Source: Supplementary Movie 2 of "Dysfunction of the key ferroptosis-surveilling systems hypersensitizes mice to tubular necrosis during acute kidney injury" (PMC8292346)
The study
The authors study regulated forms of cell death, ferroptosis and necroptosis, in acute kidney injury, using mice, cell lines, primary kidney cells and isolated kidney tubules, and test small-molecule inhibitors.

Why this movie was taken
It follows hand-picked kidney tubules, freshly isolated from mice by collagenase digestion and placed in a six-well plate. They are left unstimulated: no death-inducing drug or inhibitor is added, and no glycine was used in any of the isolation solutions. The mouse genotype is not stated for this movie. Single panel, greyscale transmitted light, with no fluorescent marker visible; the dark, elongated or curled objects are tubules and tubule fragments. Imaged with a 5x/0.25 objective at 37 °C and 5% CO2. The printed clock runs from 03:53 to 10:25; its unit is not stated but is probably hours:minutes, which would be about 2 min per frame. No scale bar.

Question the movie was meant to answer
How do the shape and appearance of unstimulated isolated tubules behave over time, and how is any change distributed along and between tubules?

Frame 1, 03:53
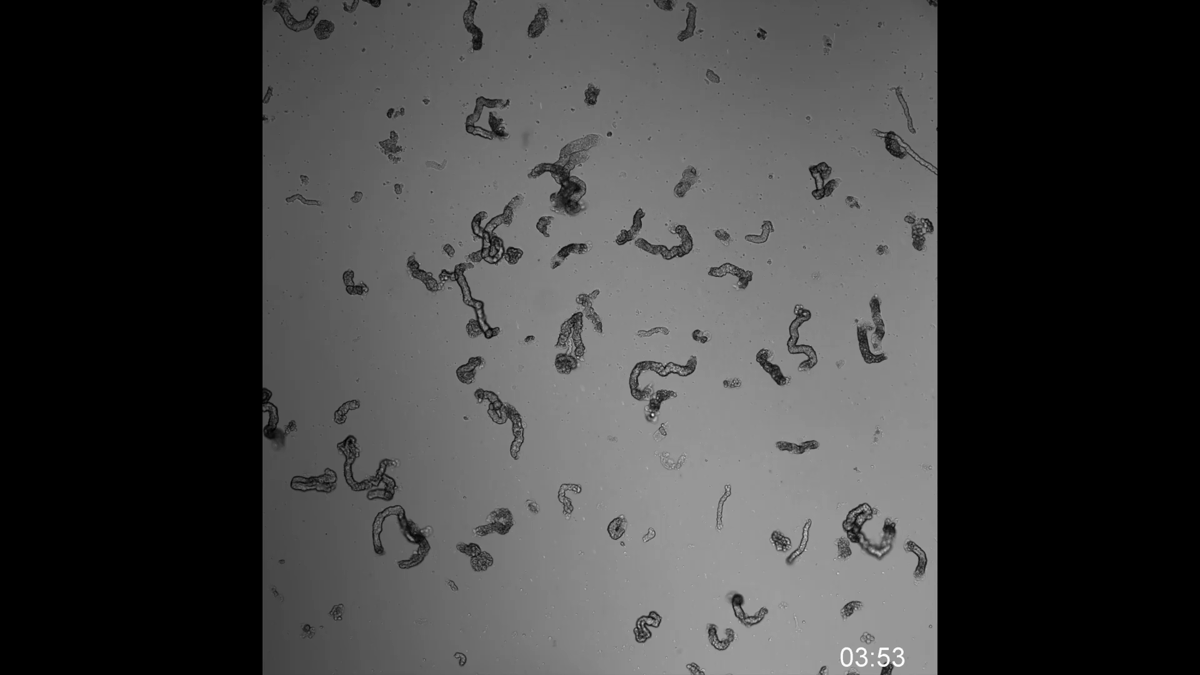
Each dark, curled object is a piece of nephron: a single layer of epithelial cells wrapped around a lumen and held in shape by a basement membrane. Most of the thick, convoluted pieces are probably proximal tubule, whose cells are packed with mitochondria to power reabsorption and so depend heavily on oxidative ATP production. Collagenase has freed them from the interstitium, blood supply and luminal flow, and no glycine, known from other work to protect renal tubular cells from membrane rupture (PMC9754625), was used during isolation. The experiment asks whether this stress alone kills the cells, and whether death strikes scattered cells or whole stretches of a tubule together. In other work, inhibiting ferroptosis, a death driven by iron-dependent lipid peroxidation, prevented synchronous necrosis of renal tubules, and in cultured cells ferroptosis spread between cells in membrane contact (PMC11947162).

At this point, probably hours into culture, the population is mixed. Many tubules keep continuous, sharply bounded walls and dense cytoplasm, consistent with intact epithelium, though transmitted light cannot prove viability. Others are already pale and granular, and a few pair a dark stretch with a paler one, as in the large branched cluster. Those pale parts may be dead cells that have lost contents, but thinner nephron segments or tissue lying out of focus would look similar. Only change over time can separate these.

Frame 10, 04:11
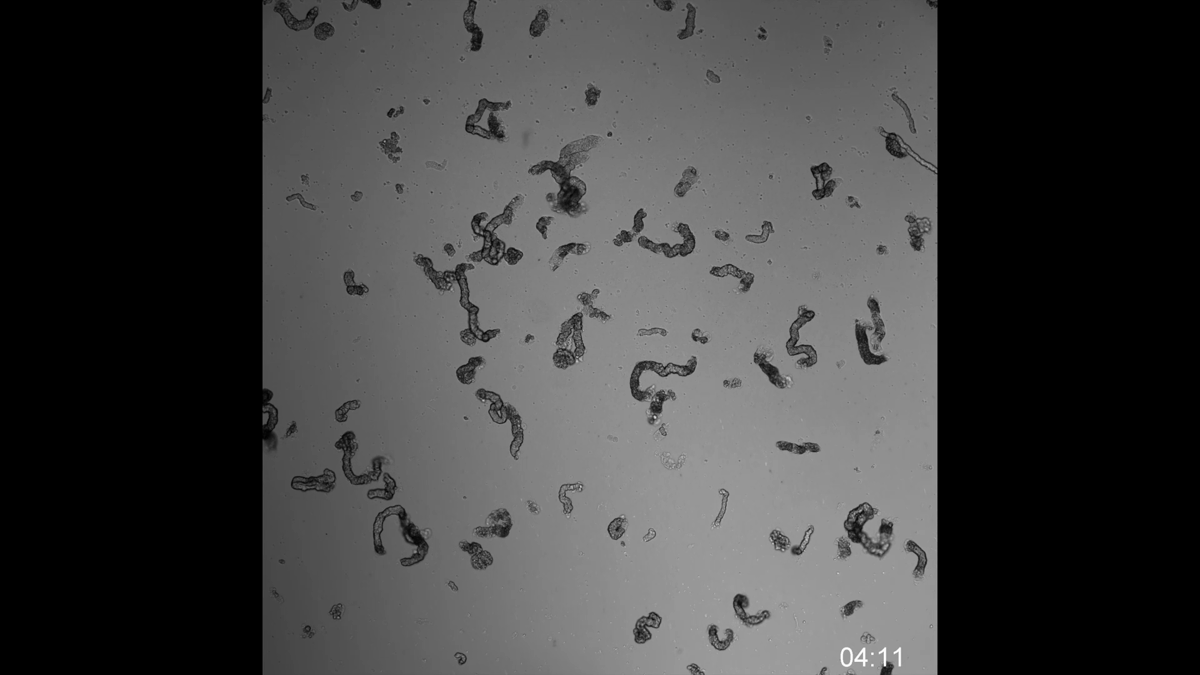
Some tubules are now losing epithelial integrity while most neighbours hold theirs, and in some the loss starts at the cut ends. The short, thick tubule beside the S-shaped one already carries small blebs at both ends at 03:53, and these grow steadily into pale, frothy caps while the middle stays dense. That fits membrane failure with swelling and loss of cytoplasm, perhaps starting where isolation tore the tubule, though cells detaching from the open ends would look similar. The small curved tubule near the centre, banded dark and pale at the start, loses about a quarter of its density, so death is probably starting independently in separate pieces. No wave front can be traced yet.

Other tubules first become denser: the hooked tubule's arm gains about 40% in optical density and the pale lumen of the C-shaped tubule narrows, as would happen if cells swell into the lumen or the wall shortens. The thin segment beside the round cell cluster at lower right loses about a quarter of its span and bends, through cytoskeletal contraction, recoil of its wall or tilting. Two pieces of the folded lower-left group move apart, probably by drift or loosening adhesion. The blebbed cluster near the right edge turns over, so its changing brightness is not evidence of death.

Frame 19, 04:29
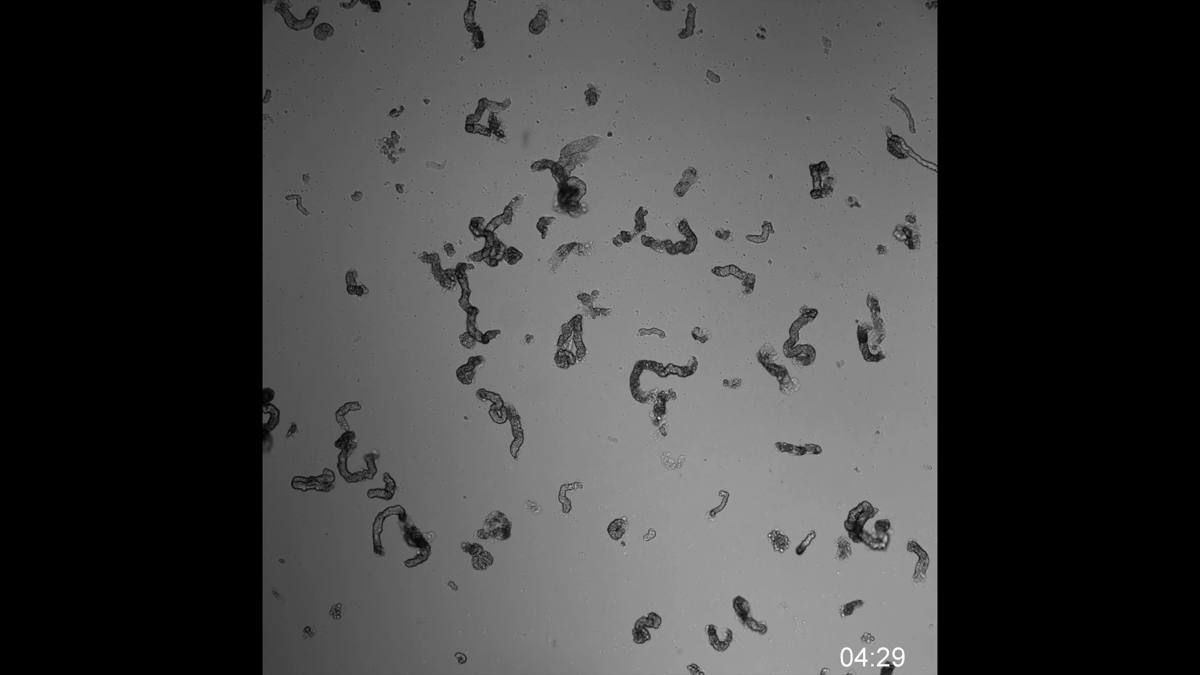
Cells now lose integrity together over whole stretches of a tubule, with a sharp border to dense neighbours in the same tubule. In the square, bent tubule at upper left, the whole upper arm turns pale between about 04:19 and 04:29, losing half its density, and the change stops at the corner while the adjoining limb stays dense. In the hooked tubule, the bend and lower arm thin together from about 04:17, losing about a quarter of their density, while the stretch just below the free end stays dark. The strand beside it becomes vacuolated and pale. Near-synchronous failure of a shared segment would explain this, as would spread too fast to resolve at about two minutes per frame. Greyscale cannot tell ferroptosis from other necrosis.

Elsewhere the change has a direction: the short, thick tubule's frothy end caps advance into its thinning middle, and the short tubule near the lower right edge begins to pale from its lower end. The small curved tubule near the centre also fades to under half its starting density. Yet many neighbours keep sharp, dense walls, so damage does not pass uniformly through the medium. The thin lower-right segment keeps shortening and its lower end darkens, probably by contraction or tilting.

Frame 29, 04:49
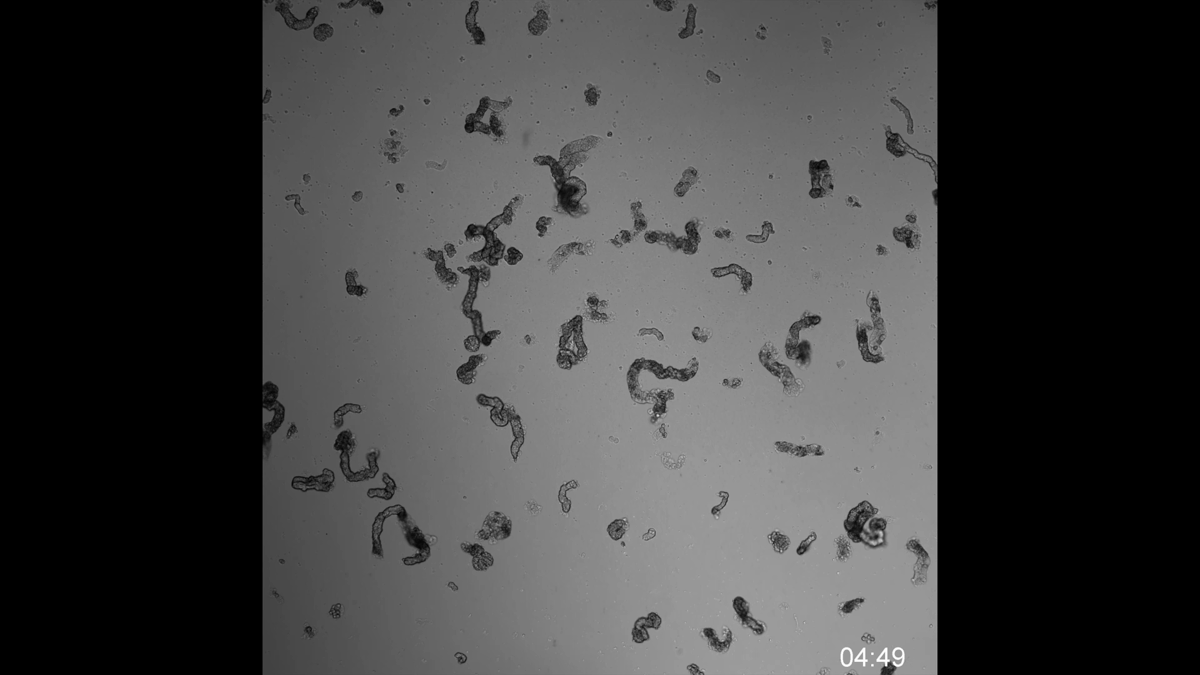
Epithelial breakdown now takes hold in more tubules, and it can empty most of one and then stop. In the short tubule near the lower right edge, paling that began at the lower end covers about two thirds of the length by about 04:37, then halts, leaving a dense upper end behind a fairly sharp border. In the C-shaped tubule, the frayed lower limb pales and the adjoining bend coarsens, and the free upper tip is also pale by about 04:41, so loss enters from both ends while the arm between stays dense. Spread between joined cells would fit, but so would greater injury at torn ends.

The curved tubule above the centre starts dense and smooth-walled, then roughens and blebs around its bend, while its right arm still keeps a wall; the forked piece beside it pales from its upper end. The rod-shaped tubule turns frothy at several places along its length, which points to near-synchronous failure under shared stress rather than a front.

The long, kinked tubule separates from its ragged companion and straightens, yet keeps sharp walls. Contact with damaged tissue has therefore not visibly transferred the damage so far. The S-shaped tubule's lower loop darkens and blurs abruptly, more likely folding out of focus than dying.

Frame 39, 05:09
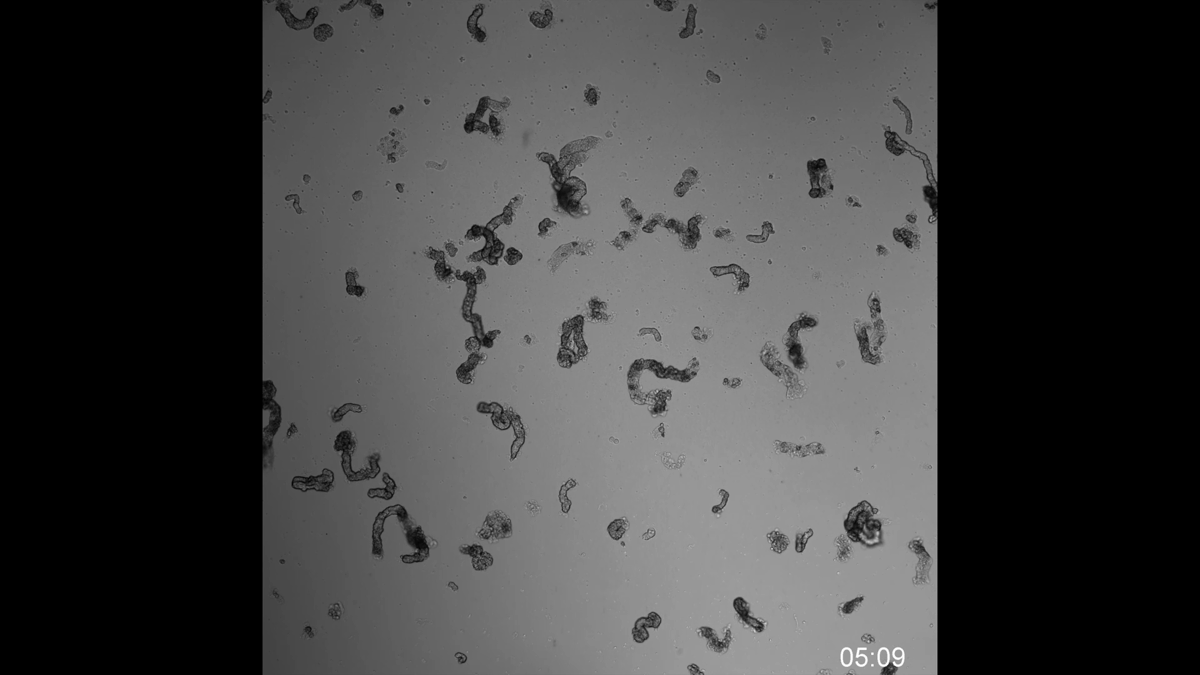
Cell breakdown now nears completion in several affected tubules, and what remains is a pale ghost that keeps the tubule's outline, probably because the basement membrane outlasts the leaking cells. In the short, thick tubule beside the S-shaped one, the last dense middle fades until almost the whole length is frothy. The rod-shaped tubule loses most of its dark patches, with all parts of its length falling to half density between about 04:53 and 05:09, so it still shows no clear direction.

In the hooked tubule, a pale cap now moves down from the free end into the one stretch that had stayed dark. Its bend had thinned earlier, so the last dense cells are being lost from two sides. This fits death passing between adjoining cells, but a graded vulnerability along the arm would look the same.

The C-shaped tubule pales further around its bend and at its upper tip while the arm between stays patchily dense. The V-shaped tubule near the bottom begins to fray, its thin arm paling and its dark end thinning by 05:09. Many lower-left tubules keep smooth walls, so timing differs between tubules. The S-shaped tubule's lower loop comes back toward focus as a dark, lumpy mass edged with blebs, so cell injury probably accompanies its folding.

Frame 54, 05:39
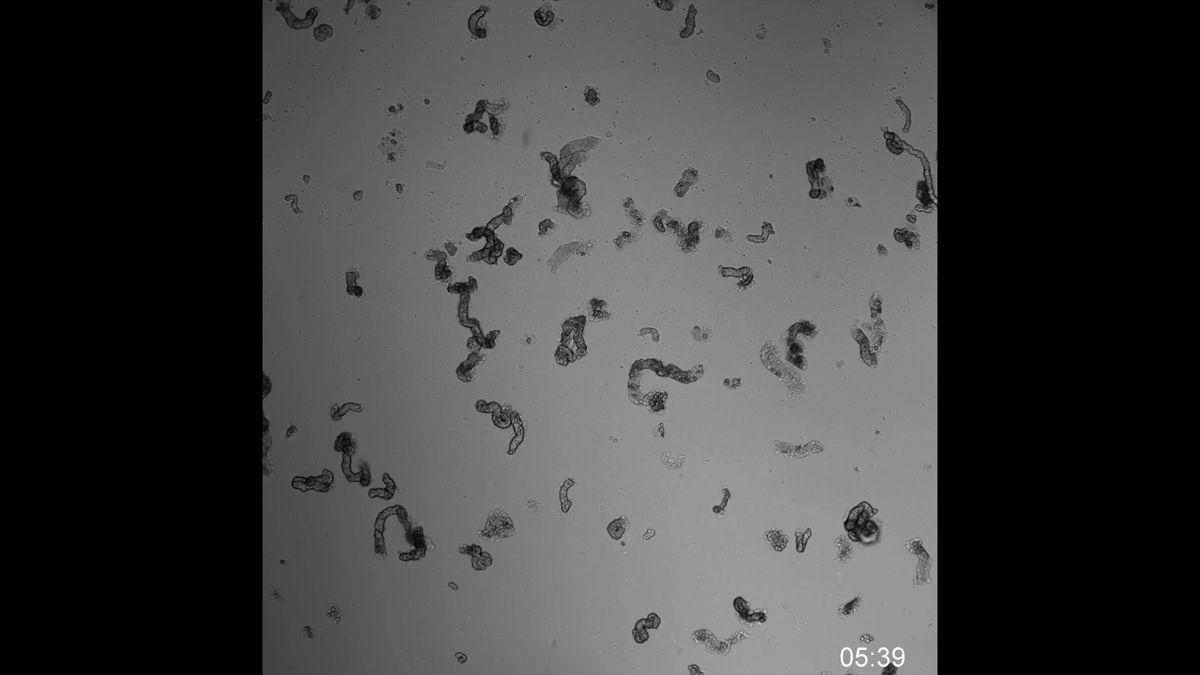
The V-shaped tubule near the bottom now breaks down over about half an hour rather than all at once. Its thin arm turns frothy and swings open by about 05:19, while the bend and opposite end stay grey and patchy and lose their last dark spots only by about 05:37 to 05:41; its overall density nearly halves between 05:09 and 05:39. Its cells probably lost cytoplasm stretch by stretch, the thin arm before the bend, which would fit spread between joined cells or unequal vulnerability. The dark tubule just beside it bends sharply but stays dense, so nearness alone does not pass the damage on.

The rod-shaped tubule is now a pale cast with one small dark spot left at its kink, perhaps a few cells that kept their contents. The chain of pieces above the centre loosens into frothy fragments, probably as cell contacts fail. The S-shaped tubule compacts and gains more blebs. The hooked tubule's darkest stretch has thinned, leaving an arm of middling density that still shows walls, so its loss is partial and has slowed. The C-shaped tubule keeps a dense middle between its pale tip and pale lower limb, and many lower-left tubules hold their walls.

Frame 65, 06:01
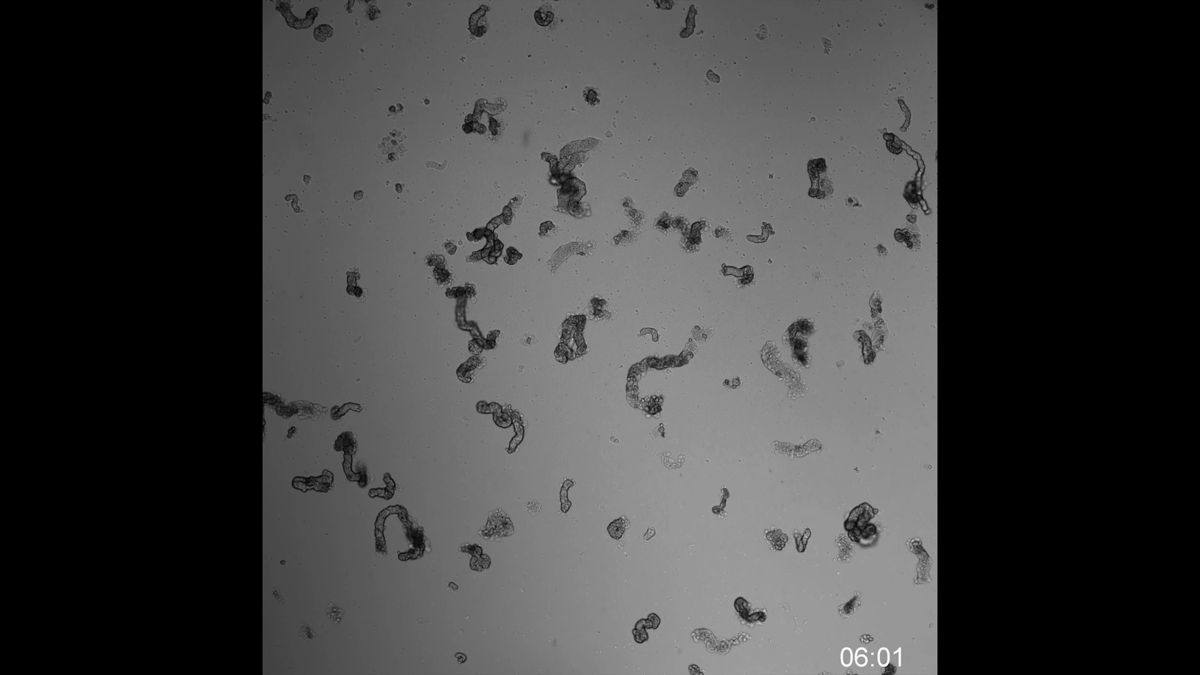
Breakdown now restarts in a tubule that had stopped. In the square tubule at upper left, whose upper arm paled around 04:25, the adjoining limb stayed dense and even darkened until about 05:47, then loses roughly a third of its density by 06:01, while the corner piece below stays dark. Death thus takes a second stretch next to the first after more than an hour, which fits neighbour-to-neighbour loss held up at a border, or a second segment with its own later threshold. The darkening beforehand may reflect cells swelling into the lumen or the limb shortening.

The C-shaped tubule refolds: its upper arm swings upward from about 05:47, carrying the already pale tip with it, and the middle stays dense between the tip and the damaged lower limb. The curved piece in the chain above the centre curls up on itself and blurs, so whether it loses its wall cannot be judged. The hooked tubule's arm curls into a loop that still shows walls.

A partly frothy tubule swings in at the left edge and comes up to a small curved one, which keeps sharp walls so far. Many lower-left tubules also hold, consistent with separate timing between tubules.

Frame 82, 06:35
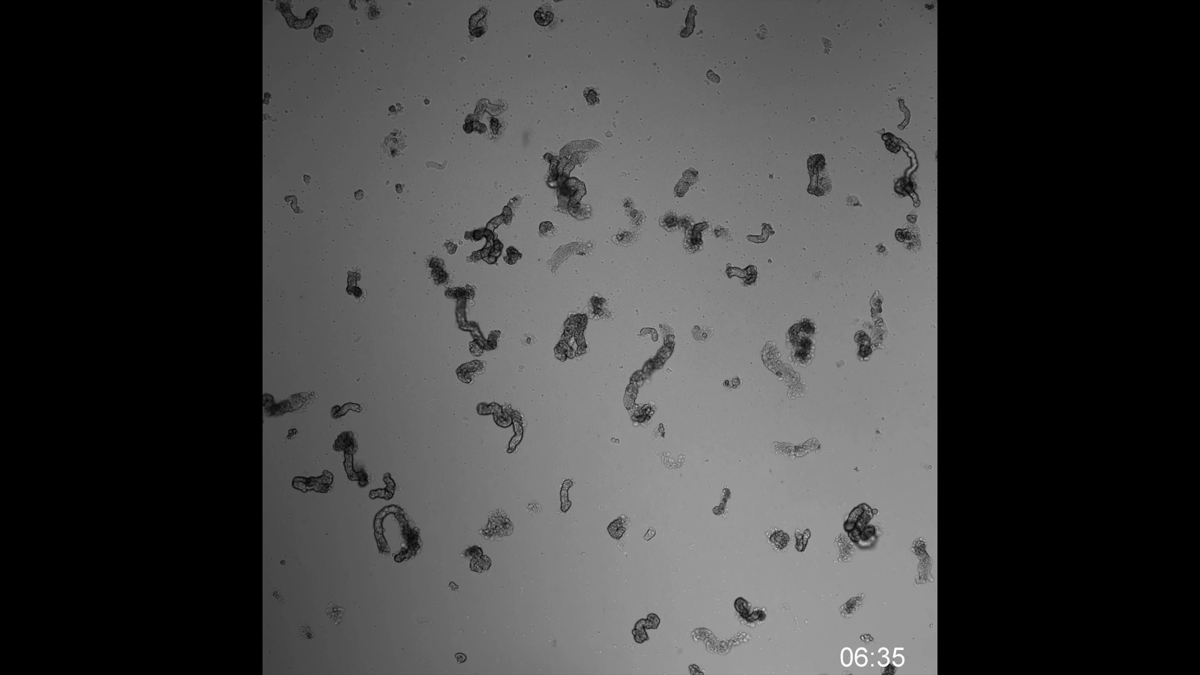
Loss of epithelium now continues mainly inside tubules already damaged. In the square tubule at upper left, the second limb keeps paling and by 06:35 has lost more than half of its peak density, while the dark piece beyond the lower corner holds. The C-shaped tubule swings open into a slanting, wavy strand with its tip still pale and its lower stretch coarse and bubbly. A dense, roughening middle remains between them, so the two zones have not joined and any advance is slow. The hooked tubule's arm, a smooth loop at 06:01, becomes compact and knobbly by about 06:23, probably as its cells bleb or detach, though folding may contribute. Its breakdown was delayed rather than prevented.

The horseshoe-shaped tubule at lower left closes gradually through the interval. Its inner arm is now rough and fringed with blebs around a dark knot, while its outer arm keeps a smooth wall, so shortening of the damaged side could draw the ends together, although drift and tilting could contribute. The frothy left-edge tubule moves away from the small curved one, which still has sharp walls, so near contact visibly passed on no damage. Many lower-left tubules also remain dense.

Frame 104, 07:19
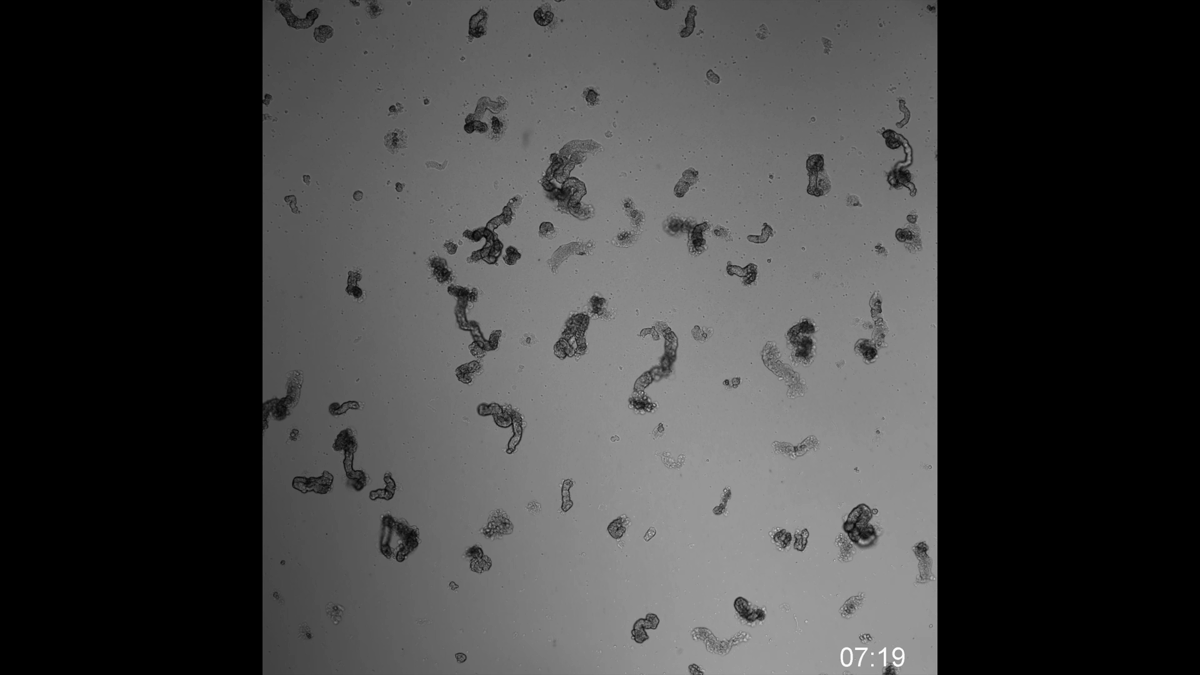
Cell loss now proceeds slowly, mostly at the margins of tubules already damaged. In the hooked tubule, the last dense arm gains a ring of rounded blebs and loses its sharp outline by 07:19, so its cells are probably swelling or detaching while its core stays dark. The C-shaped tubule's lower end remains a rosette of rounded bodies, yet its middle stays dense. Its pale zones still have not joined, arguing against a fast wave here. Its shortening after about 07:05 accompanies blurring of the middle, so tilting or folding may contribute as well as contraction. Its pale tip comes up against a small, thin, curved tubule, whose outline stays sharp despite the contact.

The horseshoe-shaped tubule closes progressively into a compact triangle while nearby tubules stay almost still, so flow of the medium is an unlikely cause. Cytoskeletal contraction or recoil of its wall is plausible, and its smooth outer arm also tilts partly out of focus. Many lower-left tubules keep dense, smooth walls, so isolation stress has still not visibly broken down every tubule.

